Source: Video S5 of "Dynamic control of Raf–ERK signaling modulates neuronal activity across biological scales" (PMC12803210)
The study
The authors build opto-miniRaf, a blue-light-controlled activator of ERK delivered by AAV, and test whether ERK signalling affects neuronal activity in culture, brain slices and mice.

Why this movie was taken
It belongs to a before/after pair testing K252a (1 µM), a Trk receptor inhibitor; S5 is the recording before the drug. Primary rat cortical neurons carry opto-miniRaf and the calcium indicator jRCaMP1a (red, brighter when calcium rises), and are imaged at 13 days in vitro. No blue light stimulation is described for this pair. Single panel, widefield epifluorescence, 10× objective. Methods state 4 frames per second. The printed clock runs from 00:00 to 12:27, presumably min:s; its units are not labelled and it does not clearly match the stated rate. Scale bar 100 µm.

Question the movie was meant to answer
What spontaneous calcium activity do the neurons show over the recording, in which cells, and how is it distributed in time?

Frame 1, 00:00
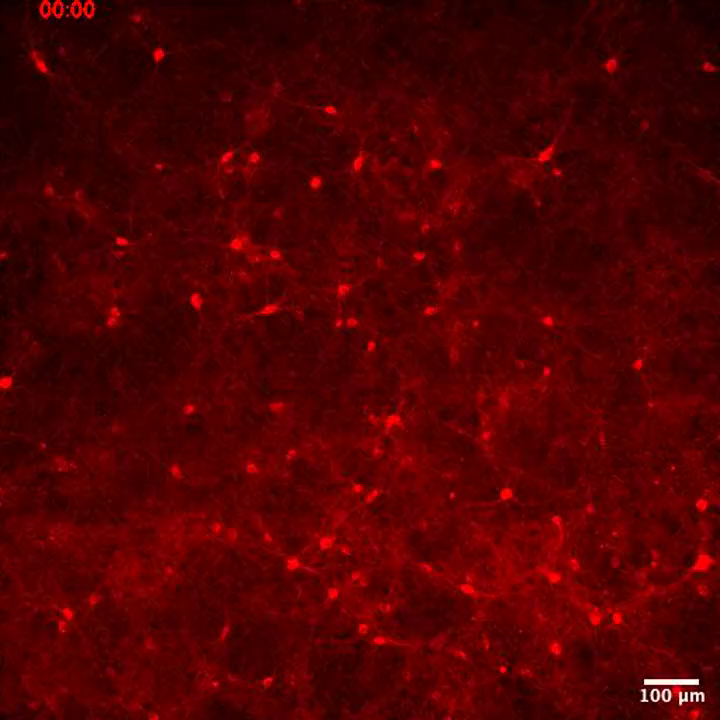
These rat cortical neurons, 13 days in culture, have grown into a dense synaptic network: the brighter spots are cell bodies, some with tapering dendrites, and the haze between them is probably a mat of overlapping and out-of-focus neurites. In cultures of this age, recurrent glutamatergic excitation, restrained by GABAergic cells, typically produces spontaneous bursts shared by many neurons. Spikes open voltage-gated calcium channels and synaptic input opens NMDA receptors; jRCaMP1a reports the resulting calcium rise, which outlasts the spikes themselves because calcium clearance and indicator unbinding are slow.

The cells also carry opto-miniRaf, but with no blue light described it should be largely idle. The place of this file among the study's eight movies, and its match to the preceding file of the same field, make it probably the recording taken after 5 min in K252a, not the one before. If so, Trk receptors are probably blocked here and BDNF acting through TrkB should contribute little to ERK.

At this moment several dozen somata stand out well above the neuropil, many of them rounded and with visible processes, consistent with an intact culture. Their brightness differs between cells, but a single frame cannot separate high calcium from high indicator expression or better focus. Whether the network is resting or partway through a burst will show only when individual cells brighten or dim.

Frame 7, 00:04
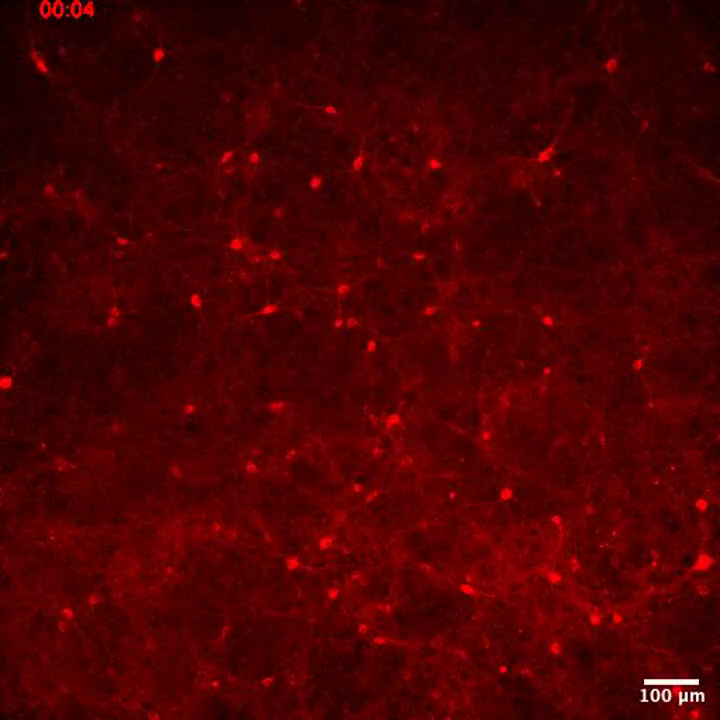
The network is probably coming down from a shared burst that had already begun when recording started. Between 00:00 and 00:04 the jRCaMP1a signal falls progressively in many somata and in the neuropil between them, with no comparable wave of brightening. That answers the question left open at the start: the first frame was probably not rest. As firing stops, calcium pumps, Na⁺/Ca²⁺ exchange and mitochondrial uptake would lower cytosolic calcium, and the indicator's slow unbinding would stretch out the decay.

The fall is uneven. Several cells nearly sink into the neuropil, while other somata nearby stay almost as bright, so a uniform loss of light cannot explain all of it. The persistent cells may express more indicator or hold calcium longer. Early photobleaching could still contribute to the general dimming; a later rebrightening of the same cells would favour calcium.

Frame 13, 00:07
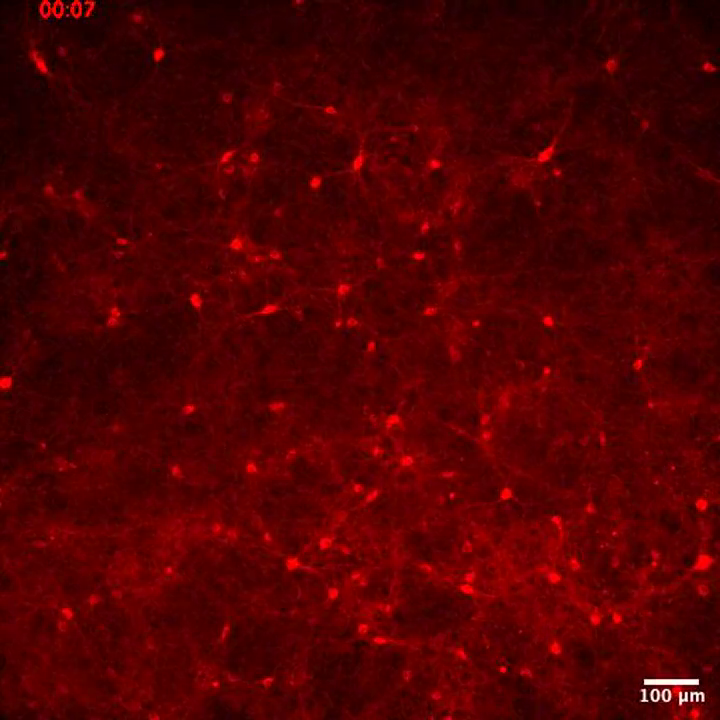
The network fires a new shared burst. The decline continues until about 00:06, then within one recorded frame jRCaMP1a rises in many somata across the field and in the neuropil between them. Neurons that had been almost lost in the haze now stand out, some with their proximal dendrites. Calcium entry through voltage-gated channels and NMDA receptors probably drives this rise, as recurrent excitation recruits cells faster than the frames can order them, so no starting site can be identified. The fast rise after a slow fall is what a calcium transient should look like. It supports calcium clearance, rather than bleaching alone, as the main cause of the earlier dimming.

Recruitment is incomplete: several already bright somata barely change, and a few keep fading beside neighbours that light up. These cells may have been left out of this burst, or their high baseline may hide a small response.

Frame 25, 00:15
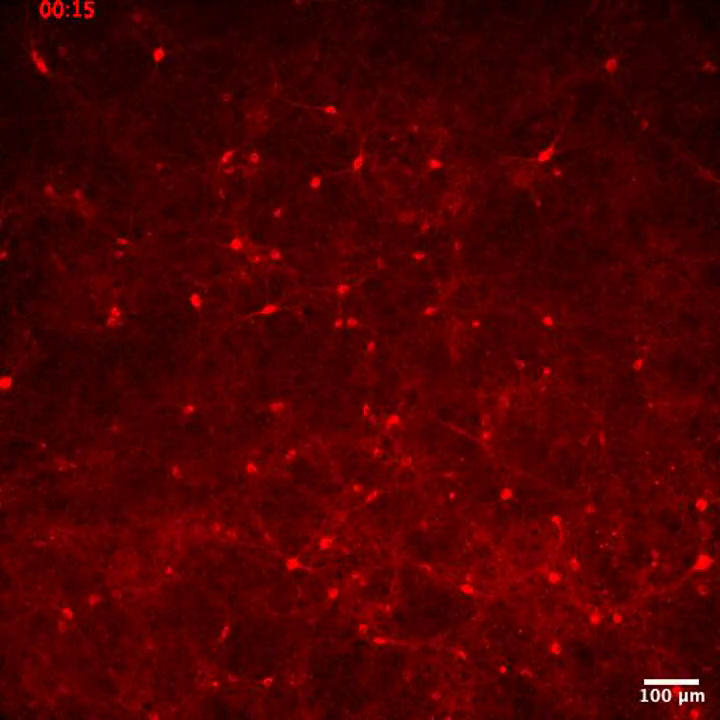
The network comes down from the shared burst, is partly re-excited within seconds, and then quietens. From 00:07 jRCaMP1a falls in many somata and in the neuropil, the neuropil gain halving in about 2.5 s on the clock. By 00:12–00:13 a second, weaker rise recruits about 20 of the 100 brightest somata, mostly in the left half and the lower right and none in the upper right, and by 00:15 that too is largely gone. Such an after-discharge suggests that recurrent excitation outlasted the first burst in part of the network, while other cells were probably still refractory. Synaptic depression and calcium-activated potassium currents commonly end such bursts, though the movie cannot show which acts here.

A few neurons keep their own timing. One in the lower-centre cluster brightens by about 00:11 and stays bright while its neighbours fade, and another to its right brightens by 00:14, so dimming from bleaching or focus drift cannot explain them. These neurons probably fire from local synaptic input or intrinsic excitability. The activity therefore includes asynchronous single-cell firing as well as shared bursts of different sizes. Many steadily bright somata show no clear transient, consistent with high resting fluorescence.

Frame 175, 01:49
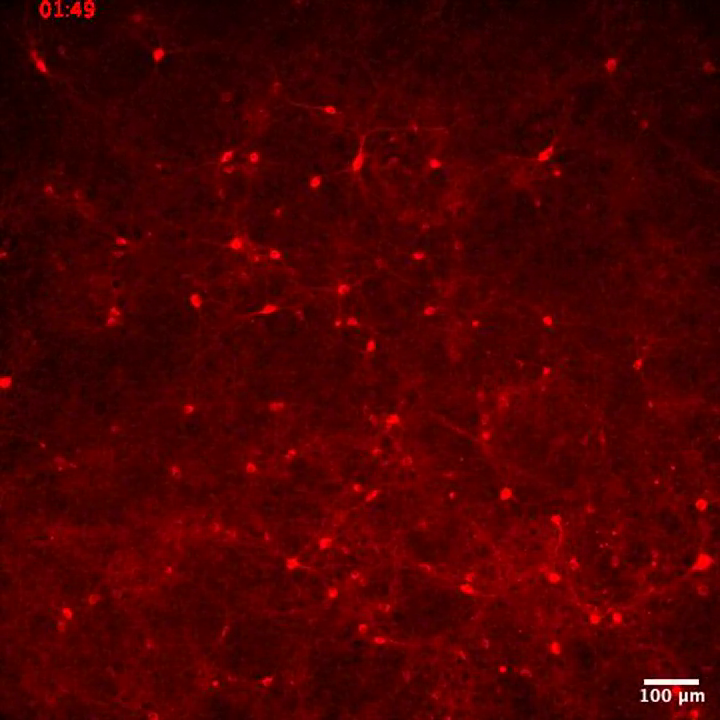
The network bursts again and again, at intervals of roughly 5 to 20 s on the clock. Between 00:20 and 01:48, shared rises recruit about a third to a half of the 100 brightest somata at 00:20, 00:26, 00:33, 00:43, 01:05, 01:18, 01:28, 01:33 and 01:48, in cells scattered over the whole field, and between them few somata stay elevated. The culture is thus in a frequently bursting state, probably driven by recurrent glutamatergic excitation, and 01:49 falls just after one of these bursts.

Two neurons show the calcium in their dendrites especially well. A spindle-shaped neuron in the upper centre lights up with its long apical-like dendrite in the bursts at 01:05, 01:18, 01:33 and 01:48, and the dendrite fades over about 5–8 s after each, so it is recruited repeatedly rather than held active. A lower-right neuron starts to brighten at 01:01–01:02, just before the 01:05 burst, together with long processes that were barely visible before; most of that gain is gone by 01:17. The processes have not grown: indicator already inside them is reporting calcium. Back-propagating spikes probably open dendritic calcium channels, perhaps with help from NMDA receptors.

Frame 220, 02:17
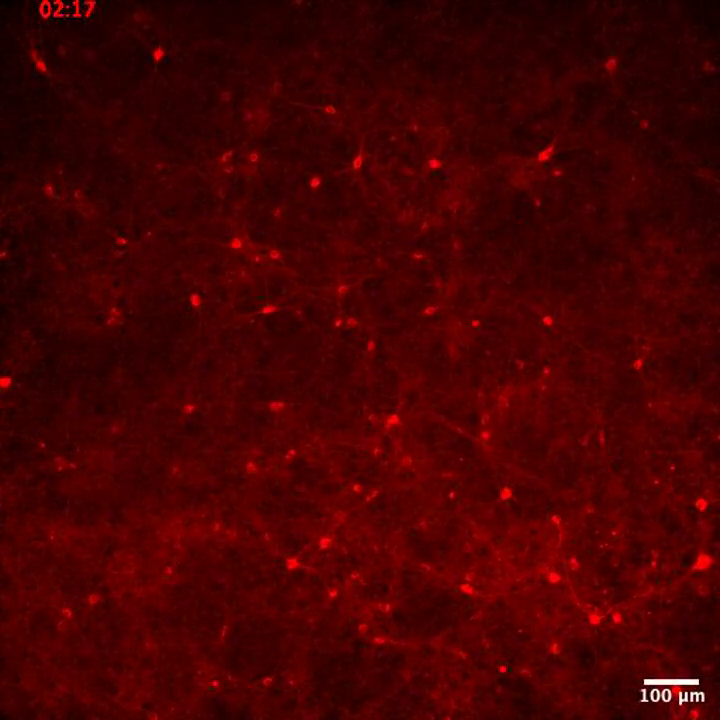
The network keeps bursting for another 20 s and only then falls quiet. Partial shared rises come at about 01:53, 01:58 and 02:01, and a wider one at 02:08 recruits 45 of the 100 brightest somata across the field. After that jRCaMP1a declines until, by 02:17, almost no soma is clearly above its resting level. The decline follows visible bursts and involves the same cells, so calcium clearance explains it better than bleaching.

The lower-right neuron active around 01:02 lights up again with its long dendrites at 02:01, as part of a shared rise, and the dendrites return to near their earlier level in about 8 s. Thin dendrites usually clear calcium faster because they have more membrane per volume. A neuron farther up the right side brightens in the same moment and fades over about 15 s; shared input is the likely reason, since many cells rise then.

A neuron just below the star-shaped cell in the lower centre peaks twice, at 01:53 and 01:58. The spindle-shaped neuron loses its signal by 02:05, regains some in the 02:08 burst, and is low again by 02:17.

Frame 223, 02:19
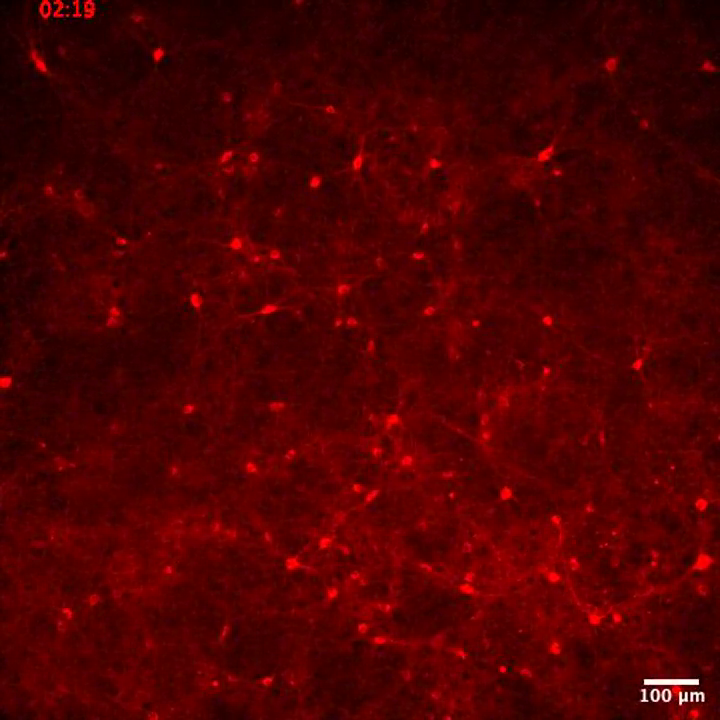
The network fires its widest burst so far, ending the quiet decline. Within about 2 s, jRCaMP1a rises in 63 of the 100 brightest somata, in every part of the field, and in the neuropil between them, which gains about a tenth. In the lower-centre cluster, several neurons that were nearly lost at 02:17 now stand out, and others brighten at the upper-left, upper-right and lower-left edges. Such widely separated cells rising together suggests that recurrent excitation spread through long-range connections, faster than these frames can order. The neuropil rise probably reflects calcium in many fine dendrites and axons.

Participation is still partial. Several steadily bright somata hardly change, so uniformly brighter illumination cannot explain the event; they may have been left out, or lie so near the top of the display range that a small rise is hidden. No cell clearly dims. The rebound also favours calcium clearance over bleaching as the main cause of the preceding dimming. The 10 s of quiet before it may have let depressed synapses recover, which could explain why so many neurons joined.

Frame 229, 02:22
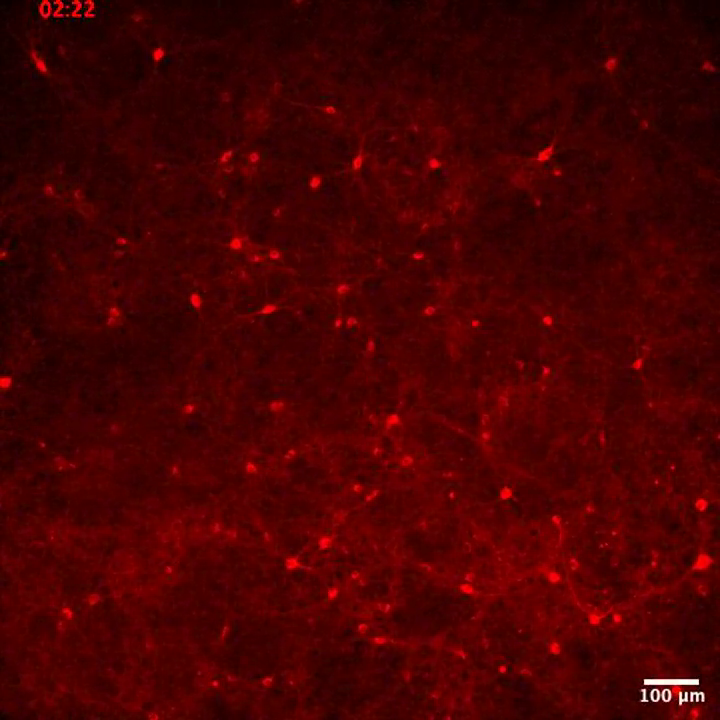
The shared burst has ended, and the network is clearing the calcium it let in. From 02:19 to 02:22, jRCaMP1a falls step by step in the neuropil and in many recruited somata. Several neurons in the lower-centre cluster, and others near the upper-left and upper-right edges, lose much of the brightness they had just gained. The neuropil gain halves in about 2.5 s on the clock. In mouse cortex jRCaMP1a signals halve about 0.6 s after a stimulus ends [PMC4846379], so the slower fall here probably reflects lingering calcium or staggered last spikes as well as the indicator, unless the clock runs slower than true seconds.

Strongly bright somata hardly change, and the curved dendrite in the lower right remains visible as the surrounding haze fades. These cells may hold calcium longer or simply contain more indicator.

No second wave of recruitment follows in these seconds, so this looks like a single brief discharge, its rise and most of its decay fitting within about five seconds on the clock.

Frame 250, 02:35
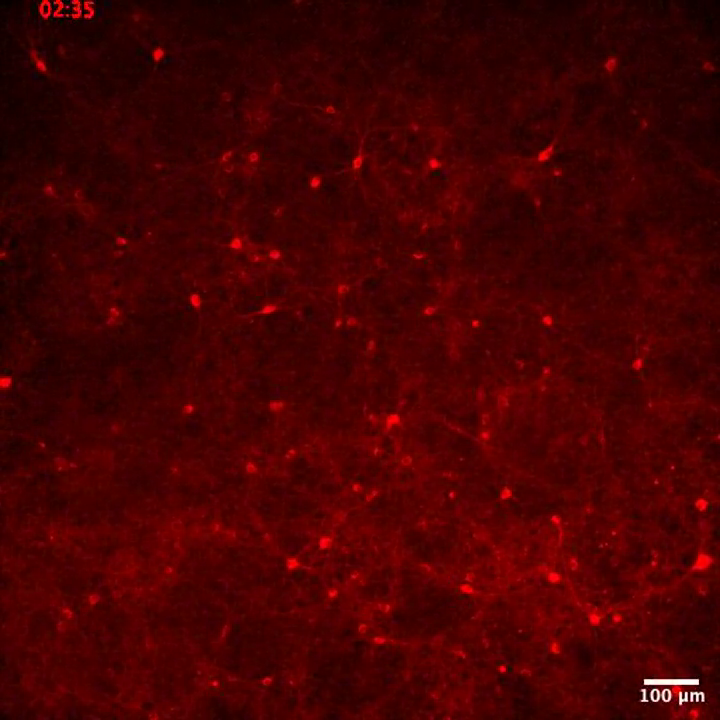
The network sinks back toward rest after two more, weaker rounds of firing. By 02:25 the spindle-shaped neuron in the upper centre brightens with its long dendrite and several finer branches, while about a fifth of the 100 brightest somata rise with it. They lie in all parts of the field, and a few cells are still falling from the previous burst, so this is a partial discharge of scattered neurons rather than a purely local one. A second small shared rise follows at about 02:27. Shared synaptic input to a subset of cells probably explains both. The spindle-shaped neuron then dims over about 5–8 s, so its calcium clears more slowly than it rises.

By 02:35 almost no soma remains above its resting level, and several in the upper left and lower centre now look like rings. jRCaMP1a was built with a nuclear export signal [PMC4846379], so the dark centre is probably the nucleus, which shows once the glow from calcium in overlying cytoplasm falls. Steadily bright neurons change little beside these fading cells, so clearance explains the pattern better than bleaching alone.

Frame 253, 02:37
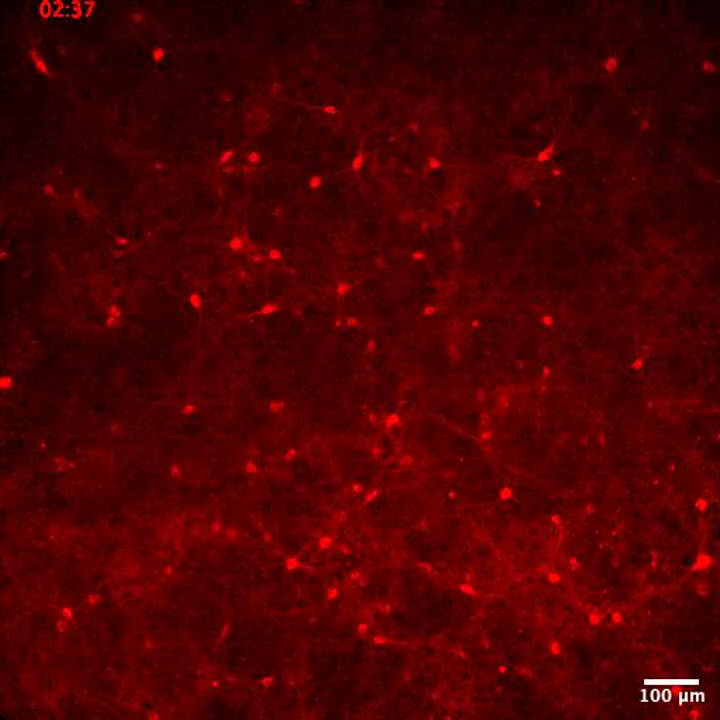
The network fires another widespread burst, cutting short its return to rest. From 02:35 to 02:36 most neurons stay near their low level; by 02:37 jRCaMP1a has risen in about half of the 100 brightest somata, from the upper-left and upper-right edges to the lower-left and lower-centre clusters, with a modest rise in the neuropil. One nearly invisible neuron left of centre becomes distinct. Recurrent excitation probably recruited these separated cells within about a second, too fast to show where it began.

Several ring-like somata fill in as they brighten, supporting the idea that cytoplasmic calcium signal masks the dark nucleus.

Recruitment is again partial: many bright somata hardly change, though none clearly dims. The upper-centre neuron with the leftward process brightens strongly, whereas the spindle-shaped neuron brightens modestly in its soma and its dendrite barely changes, perhaps because it fired around 02:25 and remains less excitable. About 18 s on the clock separate this burst from the wide one at 02:19, with only weaker rounds between, so strong bursts alternate with smaller ones.

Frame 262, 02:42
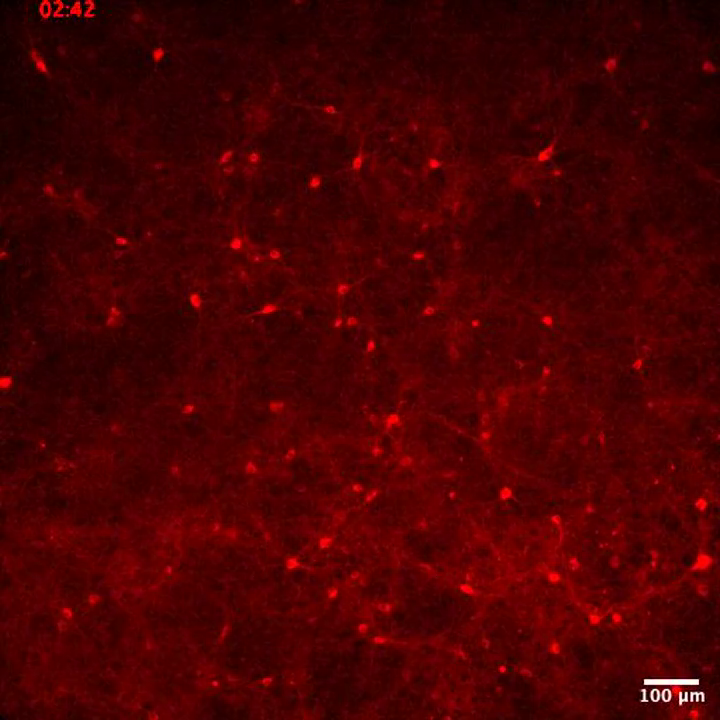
The shared burst is over, and most recruited neurons are clearing calcium without a second network discharge. From 02:37 to 02:42, jRCaMP1a falls gradually in the neuropil and in many somata. The neuron left of centre that had just become distinct nearly disappears again, and several lower-centre cells fade with it. Some somata regain dark centres, which fits loss of cytoplasmic signal around an indicator-poor nucleus. This fast rise and slower fall resembles the 02:19 event, suggesting another brief discharge.

A few neurons depart from the shared decay. One near the centre brightens by about 02:39 and stays bright through 02:42 while its surroundings dim, and another on the left side becomes somewhat brighter. Their signals probably reflect late or continued firing after the main burst, driven by residual synaptic input or their own excitability. Steadily bright somata change little, so calcium clearance explains the uneven decline better than bleaching.

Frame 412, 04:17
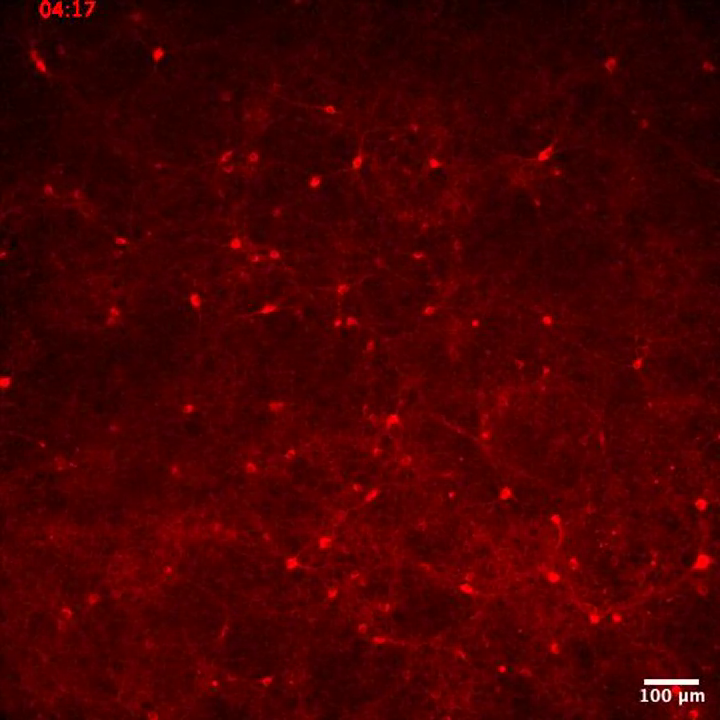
The network keeps producing shared bursts about every 10 to 20 s, each followed by clearance. Between 02:46 and 04:08, shared rises recruit 30 to 39 of the 100 brightest somata at 02:46, 03:02, 03:25, 03:43, 03:57 and 04:08, fewer than the roughly half that joined at 02:37. Not all bursts involve the same cells: at 03:25 and 03:57 the spindle-shaped neuron and its neighbour with the leftward process rise strongly while the soma below the star-shaped neuron stays low. The burst pattern thus suggests that different parts of the network can discharge partly apart.

The lower-right neuron fires in the same period. Its soma and long dendrites brighten at about 02:50 and fade by 02:59, brighten again at about 03:27, and do so weakly near 04:00. These episodes follow the shared bursts by a few seconds, so it may be a late follower driven by residual excitation, or it may keep its own rhythm. Each probably reflects a volley of spikes that back-propagate into the dendrites. A right-side neuron brightens separately at about 03:42 and 04:01.

By 04:17 the neuropil is dimmer than at 02:42, as clearance after the last burst would predict, with slow bleaching probably adding to it.

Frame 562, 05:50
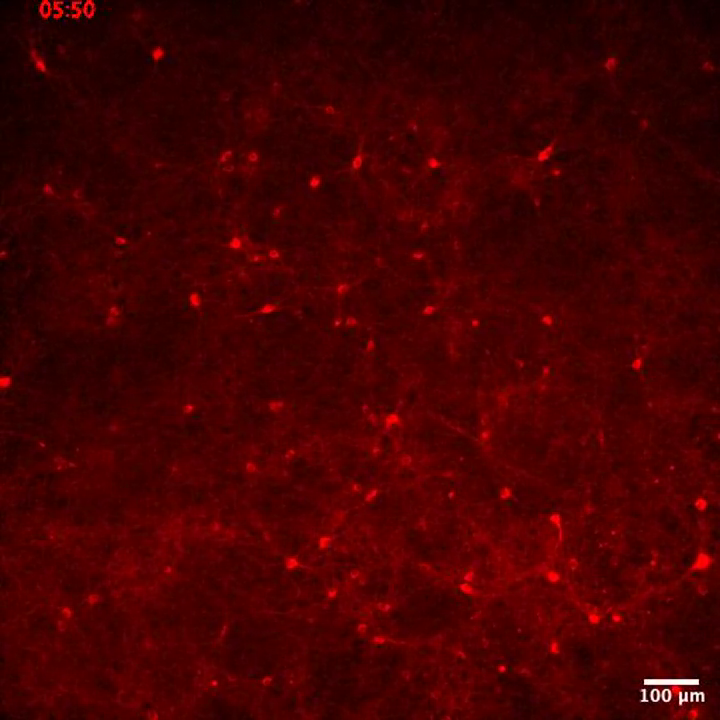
The network bursts several times more, then has its longest lull so far. At 04:40 and 04:57, about 40 of the 100 brightest somata rise. The first burst is strongest in the lower half and hardly touches the spindle-shaped neuron, which had brightened separately around 04:28; the second reaches more of the upper-left cells. Two smaller rises follow at 05:11 and 05:16, then little happens until another burst of 40 somata at 05:45. Synaptic depression or after-hyperpolarization built up by the repeated bursts could lengthen the pause, though the movie does not report either.

A small soma just above the centre brightens at 04:40 and again at 05:17, then dims by 05:35, so it joins shared events rather than firing wholly alone. In the lower right, a soma with a short curved process stands out at 04:47, 04:58 and 05:50, partly with the bursts and partly by itself.

Elsewhere, the upper-centre neuron with the leftward process fades after 04:51 and ends as a faint ring, and nearby somata also show darker nuclei. Calcium clearance probably explains the single-cell losses, but slow bleaching could contribute to the general decline.

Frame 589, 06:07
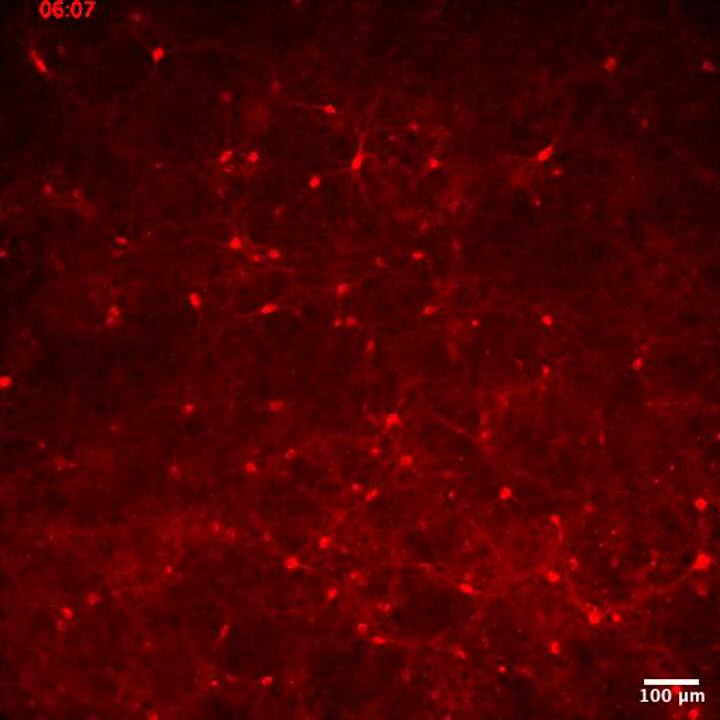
The network fires another widespread burst, and the recurrent lower-right neuron becomes active just before it. That neuron's soma brightens by about 06:02. Its curved dendrite stands out at 06:05 and is already weakening at 06:07, which suggests its spikes preceded the burst. It might have helped excite the others, but it also fired a few seconds after bursts around 02:50 and 03:27, so timing alone does not make it a trigger.

Between 06:05 and 06:07, jRCaMP1a rises in about half of the 100 brightest somata, spread over the whole field. The spindle-shaped upper-centre cell lights up with several dendrites, a neighbour brightens with its leftward process, and ring-like somata at upper left and near the centre fill in. The soma below the star-shaped neuron and a few lower-left somata also rise, so this burst joins groups that fired partly apart around 03:25 and 04:40. Shared synaptic excitation probably recruited them, and the recovery of cells that had faded argues that calcium clearance contributed to their earlier dimming.

Participation is again partial: many bright somata barely change, while the short-process neuron is dimmer than at 05:50, having fired before the burst.

